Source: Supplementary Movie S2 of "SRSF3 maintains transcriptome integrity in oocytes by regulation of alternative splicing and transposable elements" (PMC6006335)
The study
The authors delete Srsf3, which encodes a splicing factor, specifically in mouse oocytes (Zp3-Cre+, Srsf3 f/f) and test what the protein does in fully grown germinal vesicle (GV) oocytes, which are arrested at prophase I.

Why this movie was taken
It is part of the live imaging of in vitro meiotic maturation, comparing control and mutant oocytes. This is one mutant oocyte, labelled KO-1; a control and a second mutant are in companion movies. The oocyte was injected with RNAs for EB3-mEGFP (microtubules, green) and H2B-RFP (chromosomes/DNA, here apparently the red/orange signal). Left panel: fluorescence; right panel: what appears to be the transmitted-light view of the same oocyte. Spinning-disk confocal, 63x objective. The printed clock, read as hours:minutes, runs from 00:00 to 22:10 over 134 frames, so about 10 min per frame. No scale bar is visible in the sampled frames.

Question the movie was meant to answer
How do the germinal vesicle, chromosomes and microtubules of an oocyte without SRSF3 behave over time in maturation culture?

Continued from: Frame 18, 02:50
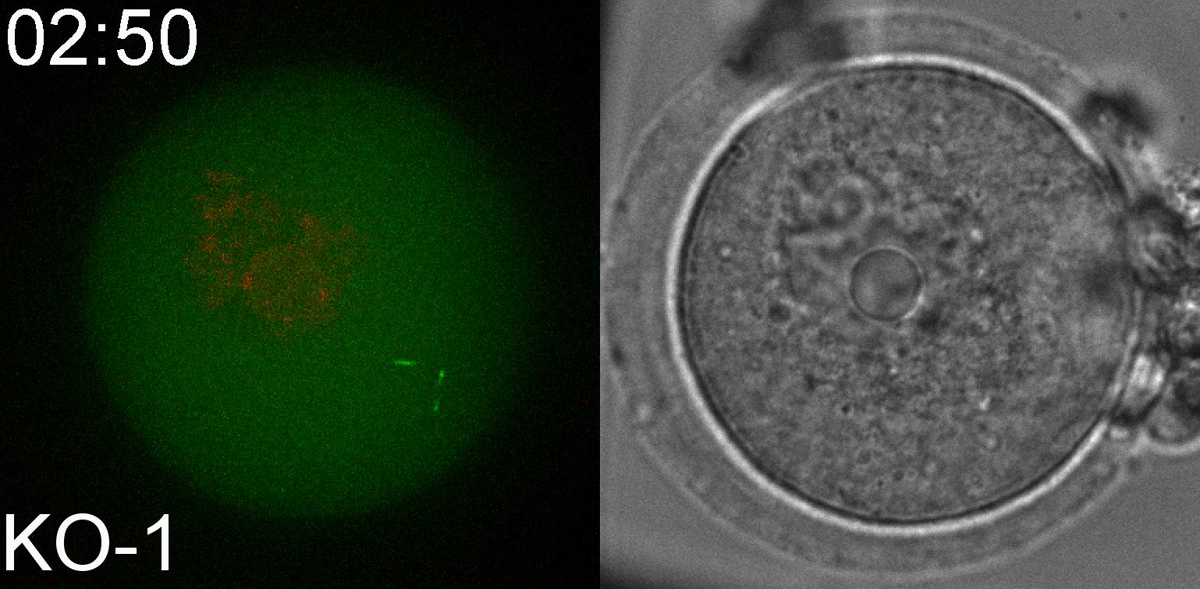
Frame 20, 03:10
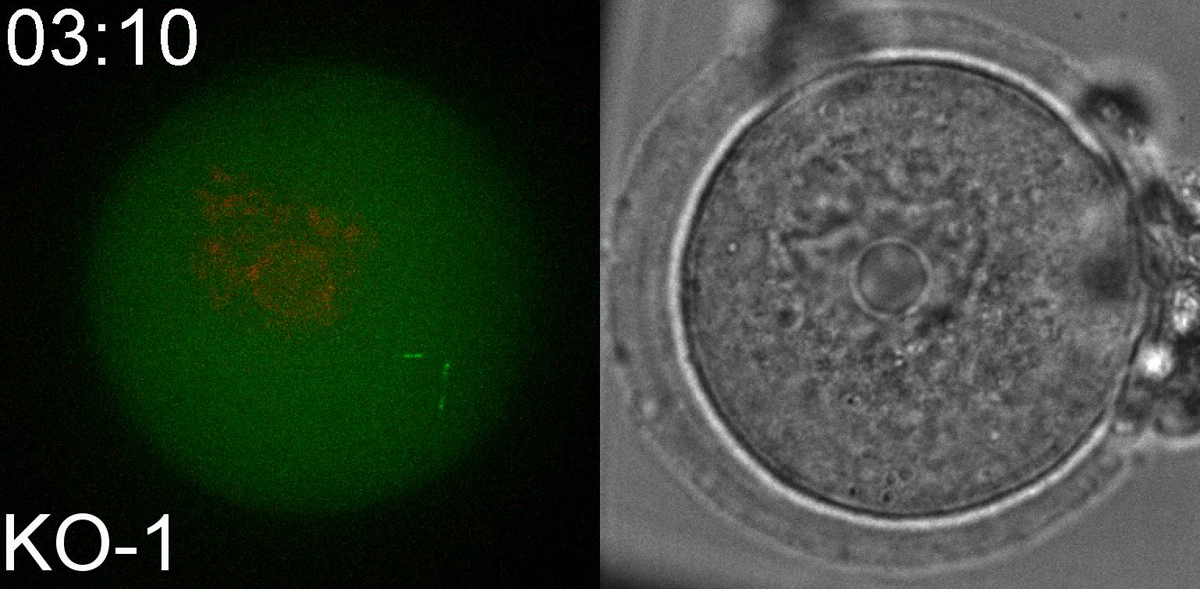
The mutant oocyte is still in prophase I at 3 h 10 min, and its germinal vesicle now shows a more complete outline. The nucleolus stays a single round body with a crisp rim. A curved contour has appeared on the nucleus's cumulus-facing side, near the edge of the H2B-RFP patch and opposite the contour noted earlier. With boundaries now on two sides of a smoother, less granular region, an intact nuclear envelope is better supported, though a focus shift probably revealed the new stretch. The folds inside the older contour changed shape, so they may lie at different depths of an irregular envelope.

H2B still marks a rounded patch over the nucleolus and a loose mesh beyond it. The older clump persists, but its opposite partner is less distinct, so that second attachment site remains tentative. No bivalents have condensed, consistent with low CDK1 activity.

In the EB3-marked bundle, the segment nearest the nucleus shortened again, consistent with reversible microtubule turnover or tilt. No spindle is forming.

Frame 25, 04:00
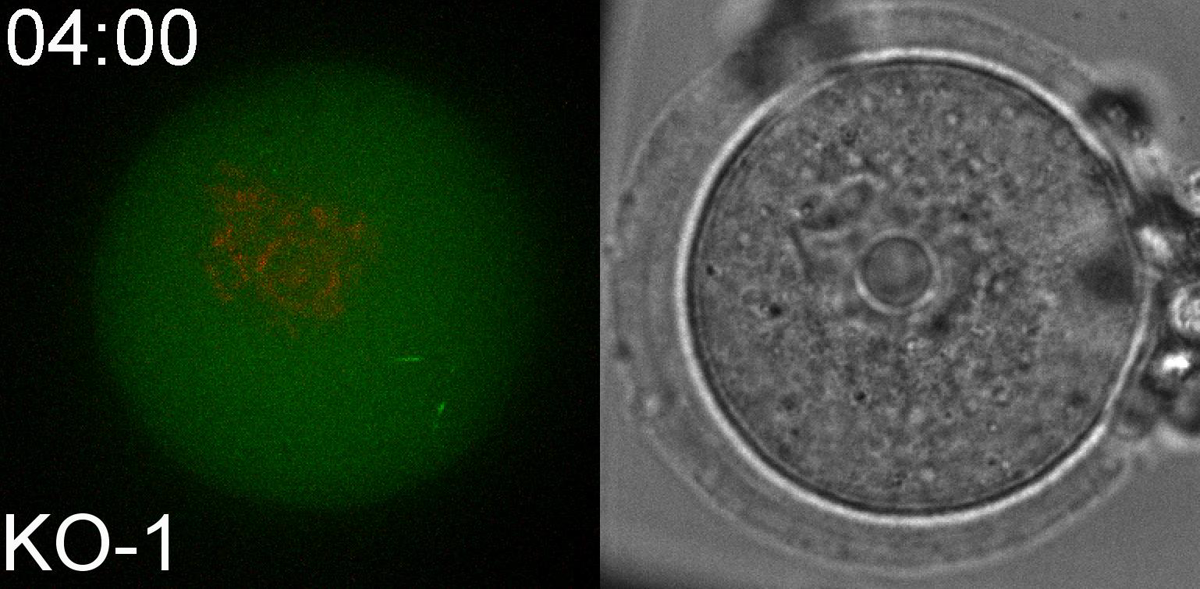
The mutant oocyte is still in prophase I at 4 h, with its germinal vesicle apparently intact. Its nucleolus stays a single, sharply bounded body throughout these fifty minutes. In other work, most control oocytes have completed GVBD by four hours after release, and the companion control has had a spindle around its chromosomes for more than an hour, so a block or marked delay is now more likely, though the release time here is unknown.

The nuclear boundary away from the cumulus cells has become a clearer, angular contour with lobes, persisting from about 03:40 along the edge of the H2B-RFP patch. The envelope is probably irregular or folded there. Envelopes can ripple before GVBD, but without condensation a better focal plane is likelier. The cumulus-facing contour faded and only partly returned, so it remains weaker evidence.

H2B-RFP now shows finer strands and rims almost the whole nucleolus, brightest at the two clumps on opposite sides. Chromatin is therefore attached around the nucleolus, while clumps and strands still fill the rest of the germinal vesicle. There are no bivalents.

In the EB3-marked bundle, the segment nearest the nucleus lengthened while the bent arm shrank to a short streak, consistent with microtubule turnover or tilt. No spindle is forming.

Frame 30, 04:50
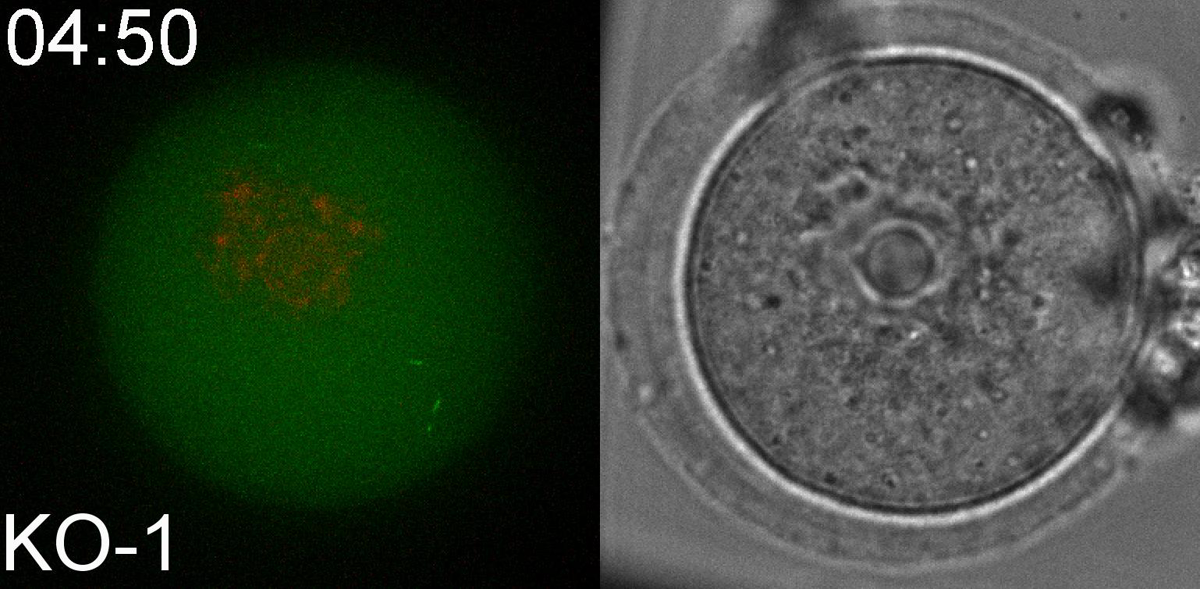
The mutant oocyte is still in prophase I at 4 h 50 min, which further favours a block or long delay in resumption over a slow start. Its nucleolus stays a single, sharply bounded body throughout, so GVBD has not begun.

The envelope's irregular boundary away from the cumulus cells keeps changing shape: the angular corner gives way to a notch, and the lobes become shorter folds. In other work, cytoplasmic actin and microtubules make the germinal vesicle envelope fluctuate, so this is probably a flexible but intact envelope, though depth changes contribute.

H2B-RFP now concentrates in several clumps near the nuclear edge that mostly hold their positions from 04:20, while the nucleolar ring blurs toward a diffuse disc. These are probably heterochromatin clusters. The patch has narrowed by roughly a tenth in area since 01:40, far less than the collapse into condensed chromosomes seen in the companion control, and no bivalents are resolved.

The EB3-marked bundle breaks into shorter segments. A faint short EB3 streak also recurs in the cytoplasm on the nucleus's opposite side, suggesting another small microtubule element, but no spindle.

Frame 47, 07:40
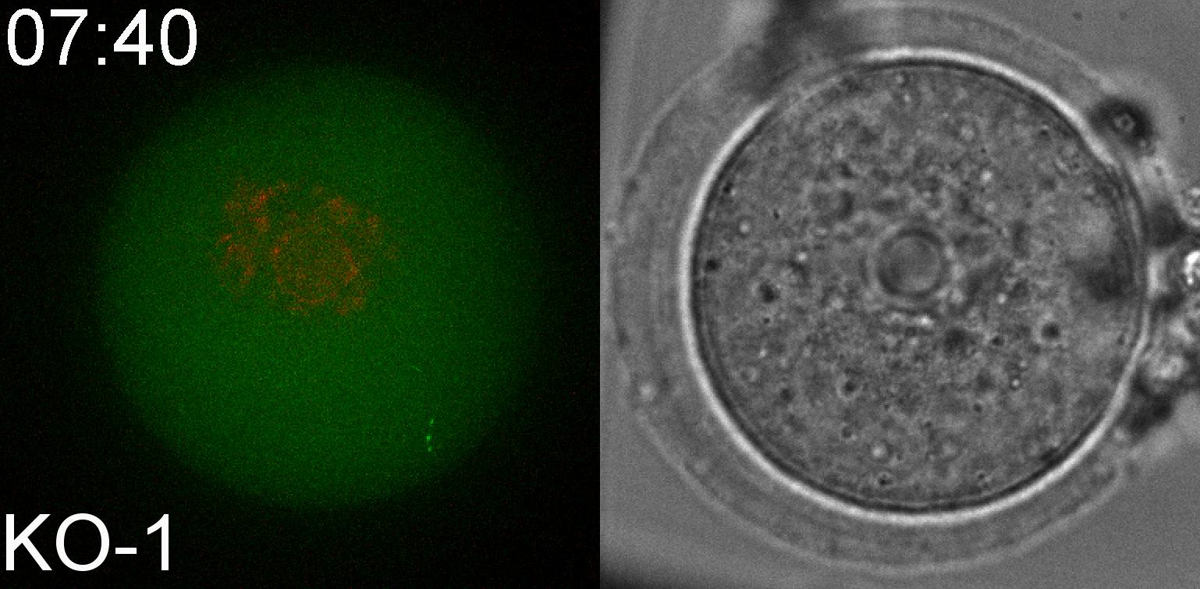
The mutant oocyte is still in prophase I at 7 h 40 min, long enough for a block or very long delay to be the best reading. The companion control has a spindle by now. The companion mutant kept its nucleolus until about 05:50, then lost it and condensed its chromosomes by about 06:30, so an oocyte from the same deletion can be late rather than blocked; this one has outlasted it. Here the nucleolus stays a single round body throughout, and H2B-RFP still marks loose chromatin with no bivalents. H2B brightness, which nearly doubled over the first six hours, has levelled off, so the oocyte probably translated the injected RNA normally while arrested.

The envelope's angular contour has faded into granular texture, but EB3 is still dimmer over the nucleus, so this is more likely a depth change than GVBD. The cytoplasm shows more dark, round inclusions than in the first hours, perhaps vesicles or lipid droplets regrouping, though focus could contribute.

The EB3-marked bundle's nucleus-facing segment almost vanishes by 05:50, and only a faint streak flickers at its old place at 06:30 and 07:30 to 07:40. The outer arm remains as a short row of spots and has shifted outward, from about three quarters to more than four fifths of the way to the cortex. The bundle is probably losing microtubules or tilting. No spindle is forming.

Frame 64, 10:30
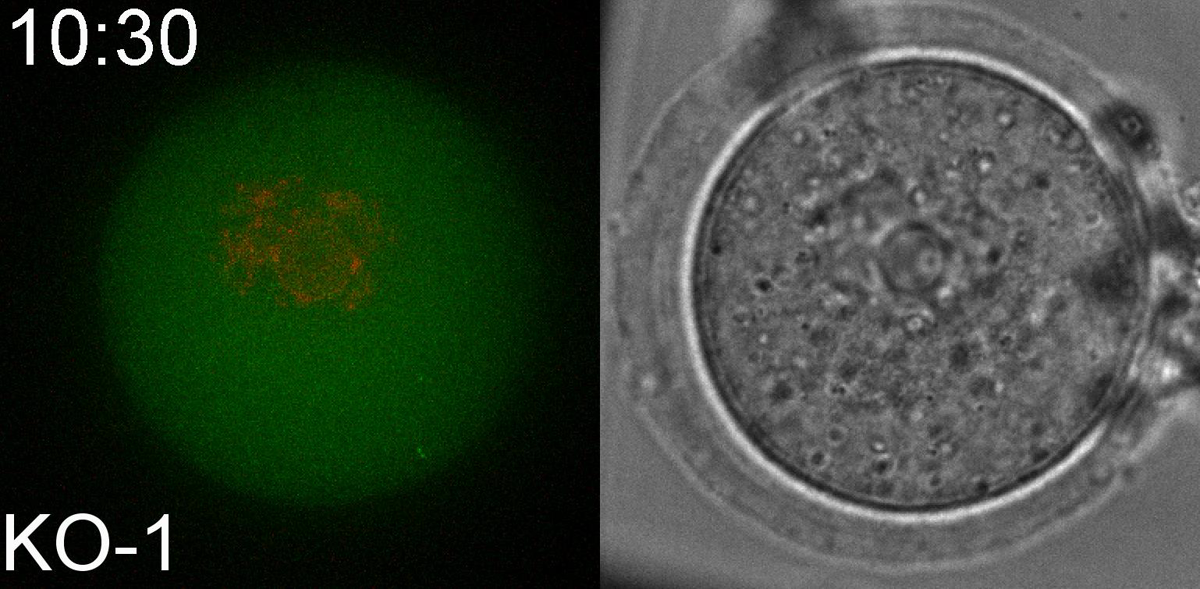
The mutant oocyte is still in prophase I at 10 h 30 min, making a block the strongest reading. In other work, many control oocytes are extruding the first polar body around 8 to 12 hours after release. Here the nucleolus keeps its round outline, H2B-RFP still marks loose chromatin with peripheral clumps and a domain over the nucleolus, and no bivalents or polar body appear. CDK1 has probably not been activated enough for GVBD.

The nucleolus itself seems to change: faint internal structure from about 08:40 becomes a small round body near its centre by about 09:40, which then lies close to its cumulus-facing edge by 10:30. This may be a cavity in the compact nucleolus, although an overlying vesicle or optical rings could mimic it. It is not the dispersal expected at GVBD.

The EB3-marked bundle dwindles from a short row to one or two spots by about 09:30, now nearly nine tenths of the way to the cortex, while a very faint spot recurs at the nucleus-facing end. Dwindling and outward drift together suggest a shrinking remnant, with tilt still possible. No spindle is forming.

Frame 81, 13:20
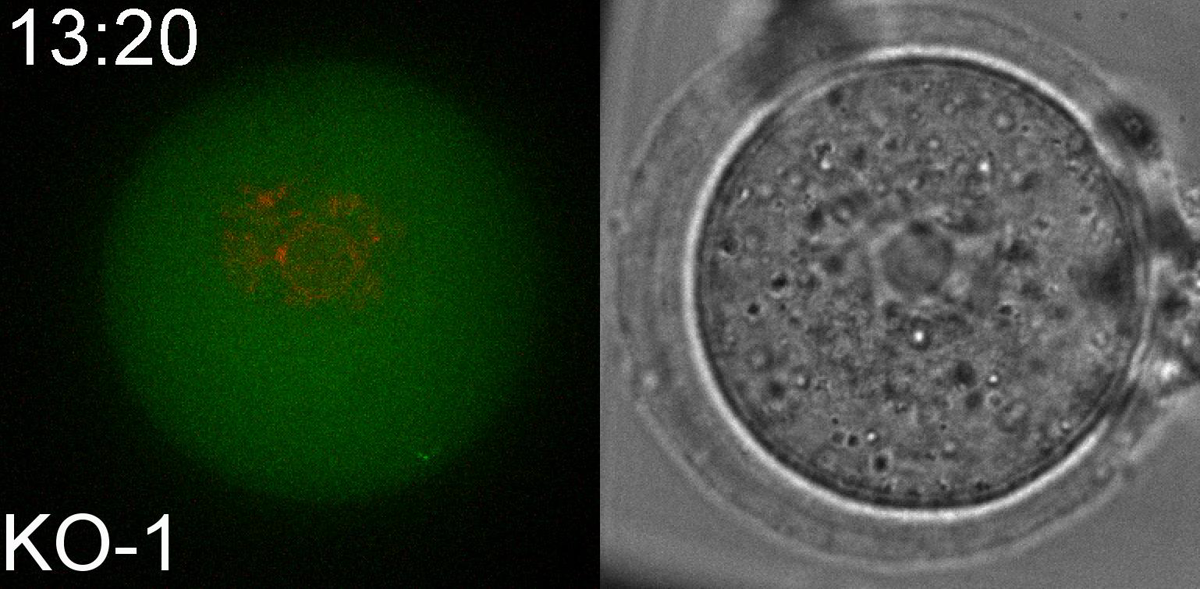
The mutant oocyte is still in prophase I at 13 h 20 min, beyond the time when many control oocytes reach metaphase II in other work; the companion control began extruding its polar body at about 10:50. A short delay is now unlikely. The nucleolus stays a single round body throughout, and a lobed boundary beside it, clearest at 11:30, probably marks part of the intact envelope.

The small body inside the nucleolus is gone by 11:00 and is not seen again by 13:20. Having reached the nucleolar edge before it vanished, it fits an overlying vesicle or optical effect at least as well as a cavity.

H2B-RFP again draws a thin, nearly complete ring around the nucleolus, with its brightest point at the same edge, facing away from the cumulus cells, where a clump has sat since the early hours. This strengthens the case for stable perinucleolar chromatin, although looser strands still fill the rest of the nucleus. No bivalents have condensed, consistent with CDK1 remaining too low for GVBD.

The EB3-marked remnant persists as a few spots about nine tenths of the way to the cortex, and a faint spot remains at the nucleus-facing end at 13:10, so the bundle's loss has slowed or stopped. No spindle is forming.

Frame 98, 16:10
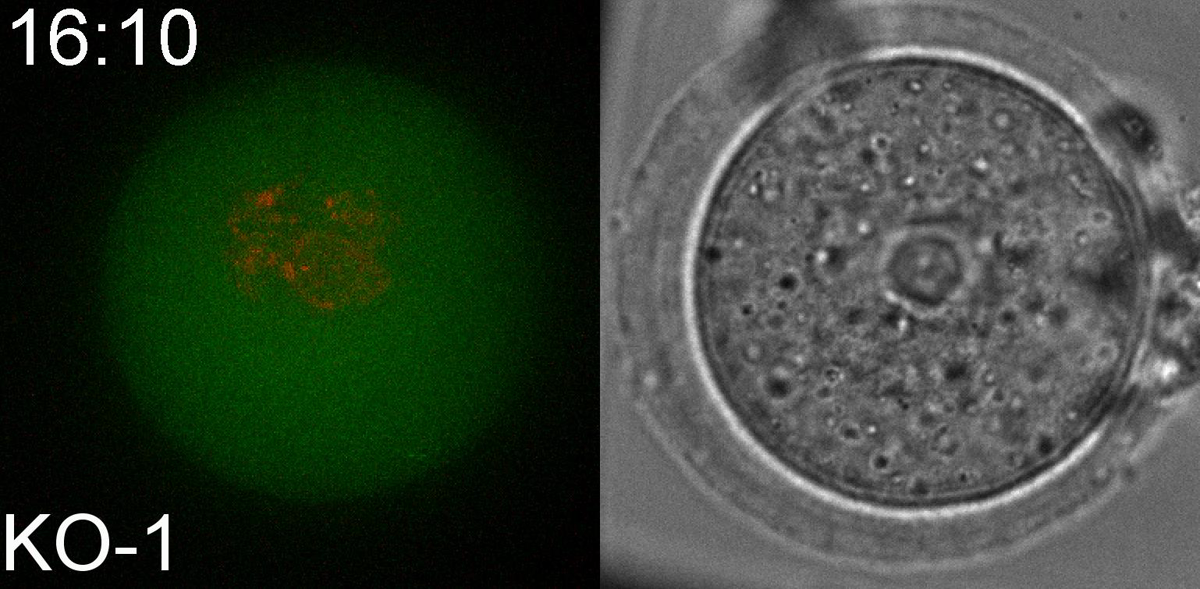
The mutant oocyte is still in prophase I at 16 h 10 min, and this looks like a block in a living cell rather than the result of death. The oocyte keeps a smooth, round cortex, and its cytoplasmic inclusions keep changing position, although more slowly than texture did in the first hours. The nucleolus stays a single, sharply rimmed body, and H2B-RFP covers about the same nuclear area as at 13:20, with no bivalents or polar body.

The perinucleolar H2B ring is retained and covers most of the nucleolar edge, brightest at the long-lived clump. The peripheral chromatin groups into clumps separated from it by a clearer gap. A depth change or slow chromatin movement could do this without condensation.

A small body appears at the nucleolar edge by about 15:10, off-centre at 15:40 and near the middle by 16:10. Its return makes a cavity possible again, but its shifting position still fits an overlying vesicle or optical effect.

EB3 brightens strikingly at the bundle's nucleus-facing end from about 14:20 to 15:10, then fades there, while the cortical spots dim but can still be made out at 16:10. The microtubule structure has therefore not gone; growing ends there may come and go, or the bundle dips in and out of focus. No spindle replaces it.

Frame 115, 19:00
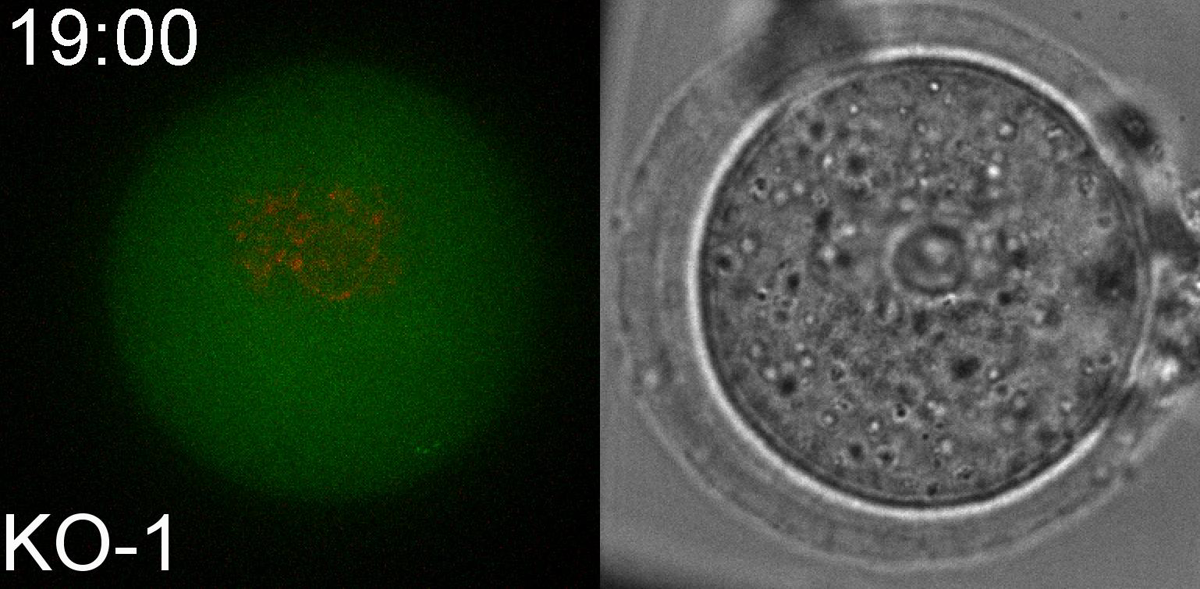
The mutant oocyte is still in prophase I at 19 h, with its nuclear organisation intact and a smooth cortex, so the block holds. H2B-RFP still marks loose clumps over nearly the same area, and the perinucleolar ring is at its clearest in these hours, raised along most of the nucleolar edge. Chromatin therefore stays attached there while the rest remains dispersed. No bivalents or polar body appear.

A straight contour beside the nucleolus, on the side of the peripheral clumps, is clear until 17:10 and then fades. On the opposite side a line of refractile granules settles from about 17:00 right at the nucleolus, along the edge of the H2B patch. Both may mark the nuclear envelope, which would place the nucleolus directly against it.

The small body stays within the nucleolar outline throughout. It lies off-centre, with a second spot, at 17:10, near the middle at 18:00 and 18:30, then off-centre again. This persistence favours an internal cavity over a passing vesicle, though optical effects remain possible.

Cortical EB3 spots stay visible and brighten again at times, so a small microtubule remnant survives near the cortex, but no spindle forms.

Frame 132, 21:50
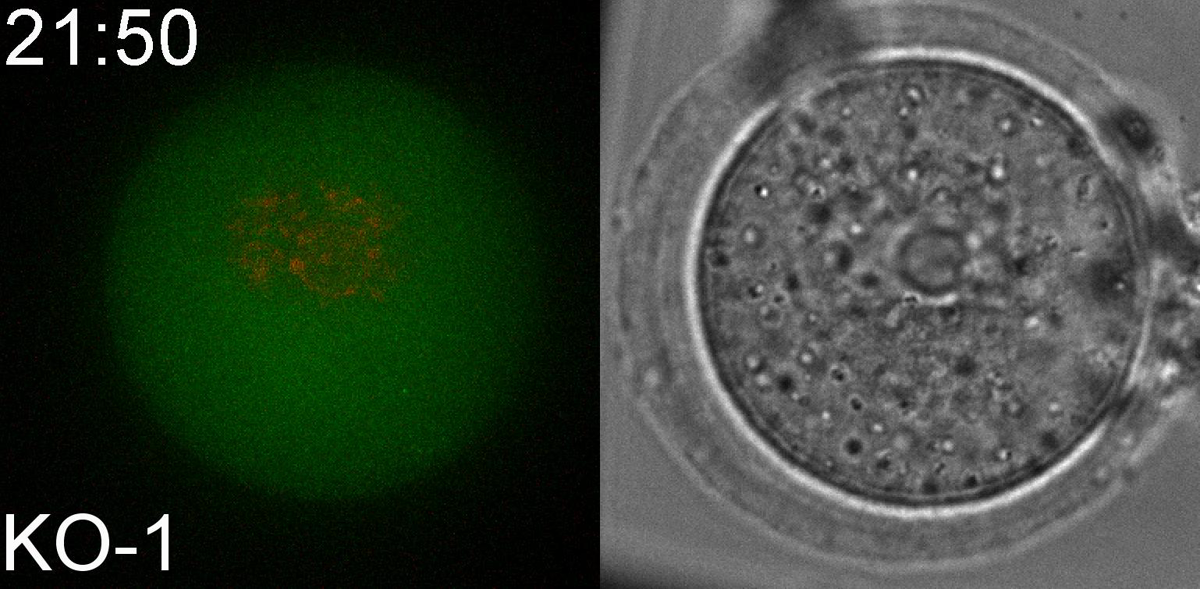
The mutant oocyte is still in prophase I at 21 h 50 min, so it has shown no GVBD across nearly the whole recording. Its cortex stays smooth and its inclusions keep shifting, which argues against death as the cause. The nucleolus remains a single round body, and H2B-RFP still marks loose clumps with no bivalents or polar body. The nuclear patch is slightly smaller than at 19:00, as part of a slow narrowing. The perinucleolar ring weakens a little but still covers most of the nucleolar edge, and the line of refractile granules stays along the nucleus's border there.

The small body inside the nucleolus is visible until 19:40 but absent from 19:50 onward while the rim stays clear. So abrupt a loss makes a stable cavity less likely than an overlying vesicle or optical effect.

The cortical EB3 remnant dwindles to barely visible spots, a spot shows again at the bundle's nucleus-facing end, and no spindle forms. Defective stored transcripts may leave CDK1 underactivated, but neither is reported here, so this movie cannot locate the fault. The companion control matured and kept its polar body through a recording of the same length, which argues against imaging in general as the cause, though not against damage to this one cell.

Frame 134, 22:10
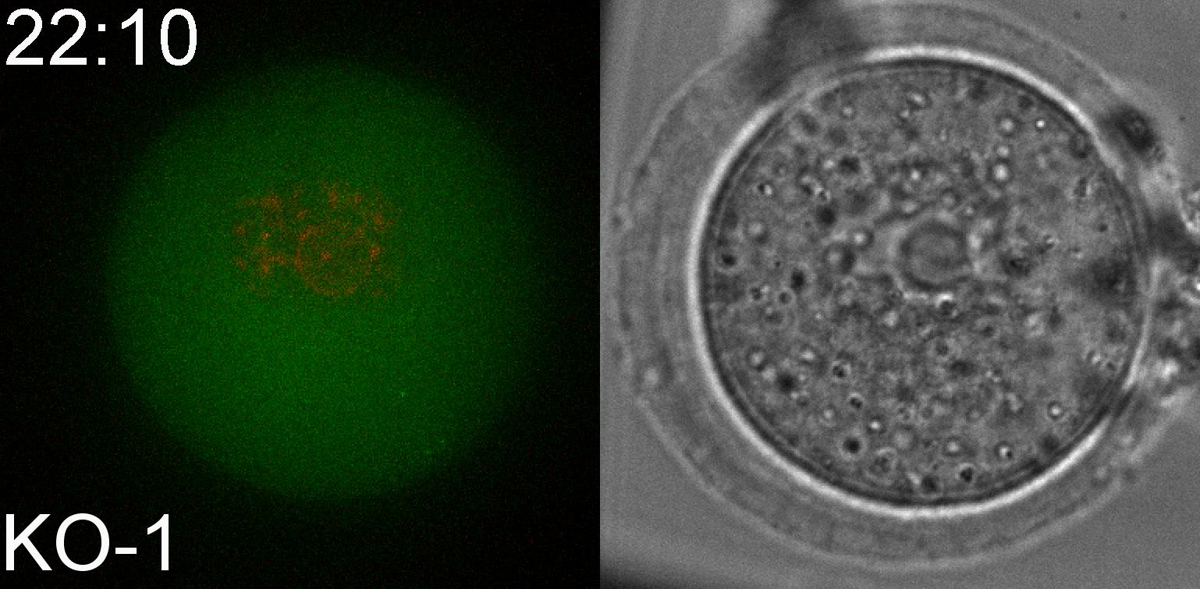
The mutant oocyte ends the recording at 22 h 10 min still in prophase I, with no GVBD, spindle or polar body at any time. The nucleolus remains a single round body, and an angular contour around a smoother zone beside it returns by 22:10, probably part of the intact envelope. EB3 is still dimmer over the nucleus, which fits an envelope that has never opened.

H2B-RFP continues to trace most of the nucleolar edge, so chromatin still coats the nucleolus. A strand links the ring to peripheral clumps, and much chromatin remains beyond it, so full surrounding is still not shown. The bright spot now inside the ring is probably chromatin on the nucleolar surface above or below the focal plane. No bivalents have condensed.

A few faint EB3 spots persist near the cortex and one at the nucleus-facing end, so a small microtubule remnant survives. The block therefore lies before GVBD, probably upstream of sufficient CDK1 activation. The companion control broke down its germinal vesicle within half an hour on its clock and the companion mutant at about six hours, which fits a variable failure of resumption after SRSF3 loss, but three single cells cannot prove the cause.

